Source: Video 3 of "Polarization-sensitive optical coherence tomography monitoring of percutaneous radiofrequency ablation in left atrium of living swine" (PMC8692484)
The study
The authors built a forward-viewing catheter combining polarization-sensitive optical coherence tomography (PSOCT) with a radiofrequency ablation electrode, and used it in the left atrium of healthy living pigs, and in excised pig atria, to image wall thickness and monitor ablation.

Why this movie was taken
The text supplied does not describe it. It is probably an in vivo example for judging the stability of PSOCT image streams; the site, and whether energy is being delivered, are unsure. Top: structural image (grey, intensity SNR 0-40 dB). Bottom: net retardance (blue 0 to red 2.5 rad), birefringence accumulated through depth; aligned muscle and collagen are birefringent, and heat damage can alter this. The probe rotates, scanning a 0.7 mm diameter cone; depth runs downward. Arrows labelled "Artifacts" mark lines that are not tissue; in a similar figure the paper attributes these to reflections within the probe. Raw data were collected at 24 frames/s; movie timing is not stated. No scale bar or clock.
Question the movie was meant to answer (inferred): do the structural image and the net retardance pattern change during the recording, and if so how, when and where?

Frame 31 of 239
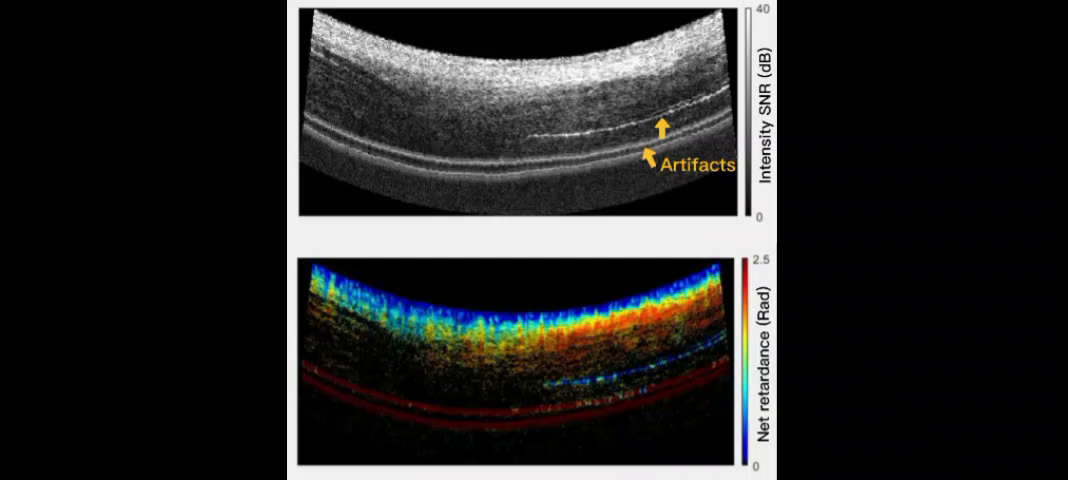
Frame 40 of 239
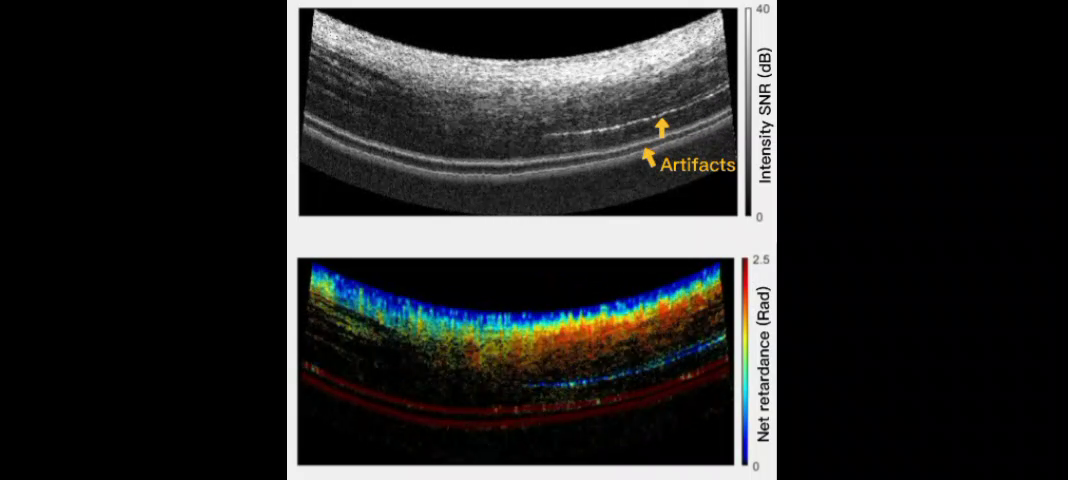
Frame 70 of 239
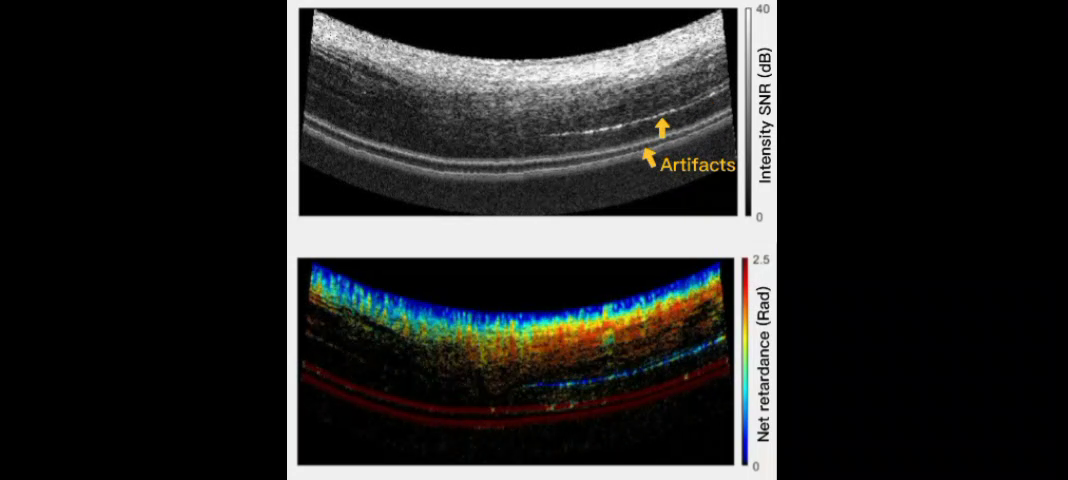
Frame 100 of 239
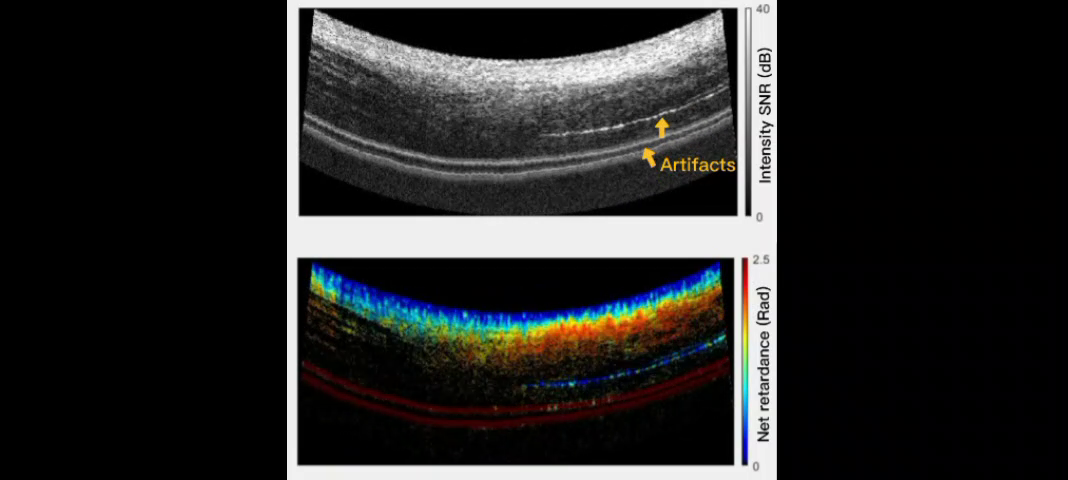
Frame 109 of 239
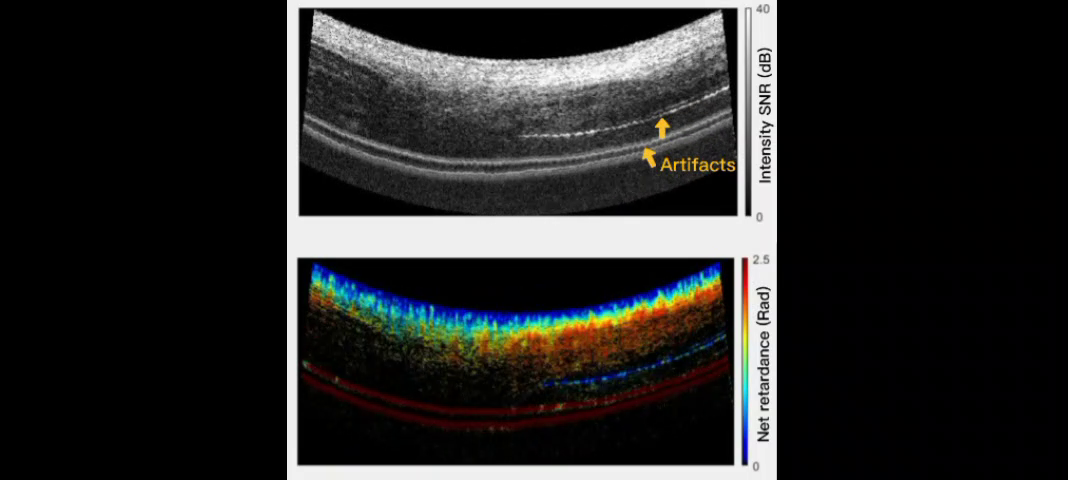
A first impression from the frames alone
Near-metronomic rhythm in deep backscatter, about 16 frames per cycle, under a surface that never visibly lifts. Deep backscatter dips near frames 14, 31, 47, 63, 79, 95 and 111, and near 175, 191, 207 and 223. It falls again at 239. That is 225 frames over 14 cycles, about 16.1 frames each. Around frames 128, 143 and 160 the dip changes form but stays close to schedule. At 24 frames/s this is about 90 per minute, plausible for an anaesthetised pig, so the wall is probably beating against the probe. The regularity leaves two alternatives: a paced heart, or an instrument period close to 16 frames such as slow catheter rotation or buffering. The beat's changing spatial pattern and the opposite behaviour of the two sides favour tissue, but do not prove it. If cardiac, the probe records mechanical phase without an ECG.

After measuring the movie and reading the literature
The pig's heartbeat shows in the image
Deep layers of one living pig's atrial wall brighten and dim about 89 times a minute while the surface against the probe hardly changes, most likely the heartbeat, which the authors already describe as 1.5 Hz noise in their recordings.

The decisive tests cannot be run here: there is no ECG, no pacing record and no movie of excised tissue. What follows is therefore a well-supported inference, counted in one movie and compared with four others.

In video 3 the rotating probe rests against the left atrial wall of a living pig. Tissue well below the surface changes brightness with a period of 16.0-16.1 frames in 4 of 4 deep regions, about 1.48 Hz or 89 per minute at 24 frames/s. This exceeds correlated noise in 4 of 4 regions (p 0.009 to 0.001) and in 41 of 91 small deep blocks, against 6 of 52 near the surface and 2 of 18 in noise. The last count shows that the test is somewhat liberal. The near-surface band is almost, not completely, free of the rhythm (p = 0.043).

The first reader's timing is right where the right-side dip is clear. From 128 to 160 that dip is lost, but the left deeper band keeps all 14 beats. The 'opposite sides' claim is narrower than stated. On the right, a shallower layer dims while a deeper one brightens, and the deeper bands of both sides brighten together. That pattern is seen; sliding or squeezing of layers is not tested.

Three of four other movies show a clear rhythm: 1.475 and 1.485 Hz in videos 1 and 5, and 2.02 Hz in video 4. Video 2, with unstable contact, does not. The birefringence map drawn inside video 5 gives 1.49 Hz independently. A fixed instrument period is unlikely because video 4 differs. However, three recordings do agree closely, and my check that video 4's rate is not an alias was inconclusive.

The source paper already explains the rhythm. The supplement reports 1.5 Hz noise at the heartbeat frequency, filters it out, and compares images at the same heartbeat phase to detect slipping. The Methods use heartbeat movement to find the wall's outer border. In ex vivo Fig. 2i no regular beat is visible by eye. Fig. 7j, from another recording, shows dips every 6 s or so, consistent with breathing. The slow rise and fall of beat strength in video 3 may have the same origin, but it spans under two cycles and is untested.

What remains unplotted is the structural brightness rhythm of video 3 and its reversal with depth. I put the heartbeat at about 95% and interest low: the authors knew the rhythm and treated it as noise.

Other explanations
Fixed instrument period near 16 frames: about 3%. For: videos 1, 3 and 5 agree within 0.01 Hz and no non-beating movie is available. Against: video 4 has no 1.49 Hz peak (1.3x median) and a strong line elsewhere; pooled noise below tissue lacks it; neighbouring depths are in opposite phase; enlarged ex vivo Fig. 2i shows no regular beat by eye, though fine irregular flecks prevent a measurement.
Codec or display artefact: below 1%. Keyframe-like bumps are about 30 frames apart.
Chance: below 1%; p <= 0.009 in 4 of 4 deep regions, with the test known to be somewhat liberal.
Paced instead of spontaneous rhythm, within the heartbeat explanation: cannot tell, about 10%. The article text does not mention pacing.
Catheter rocking with each beat rather than wall contraction: cannot be separated; would still be the heartbeat.

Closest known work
PMC8692484 (source, opened) is the nearest: same catheter, same animals, heartbeat at 1.5 Hz in birefringence and heartbeat movement of deep tissue. What differs is only that structural brightness in video 3, and its phase reversal with depth, are not analysed.
PMC7210786 (opened from character 8,000): right-atrial predecessor in living pigs; the part read covers contact and lesions, not a heartbeat signal.
PMC13053061 (keyword passages only): later PSOCT-NIRS catheter; nothing on heartbeat signal found.
PMC3230642 (in vivo intracardiac OCT): could not be opened.
PMC6719139 (search abstract only): heartbeat timing from chest-motion sensors.

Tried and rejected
Codec period. Display or background flicker. Two-frame alternation (real, separate line; removed before the a check test). Chance. Simple left-versus-right opposition. A missing beat at 128-160. Fixed instrument period (made unlikely by video 4, not excluded). Failed test: video 4's drawn depth-time panel did not resolve its alias, only broad low-frequency power. First surface fit was poor at the edges, replaced; one control region in a check had invalid pixels, so background was measured in a check.

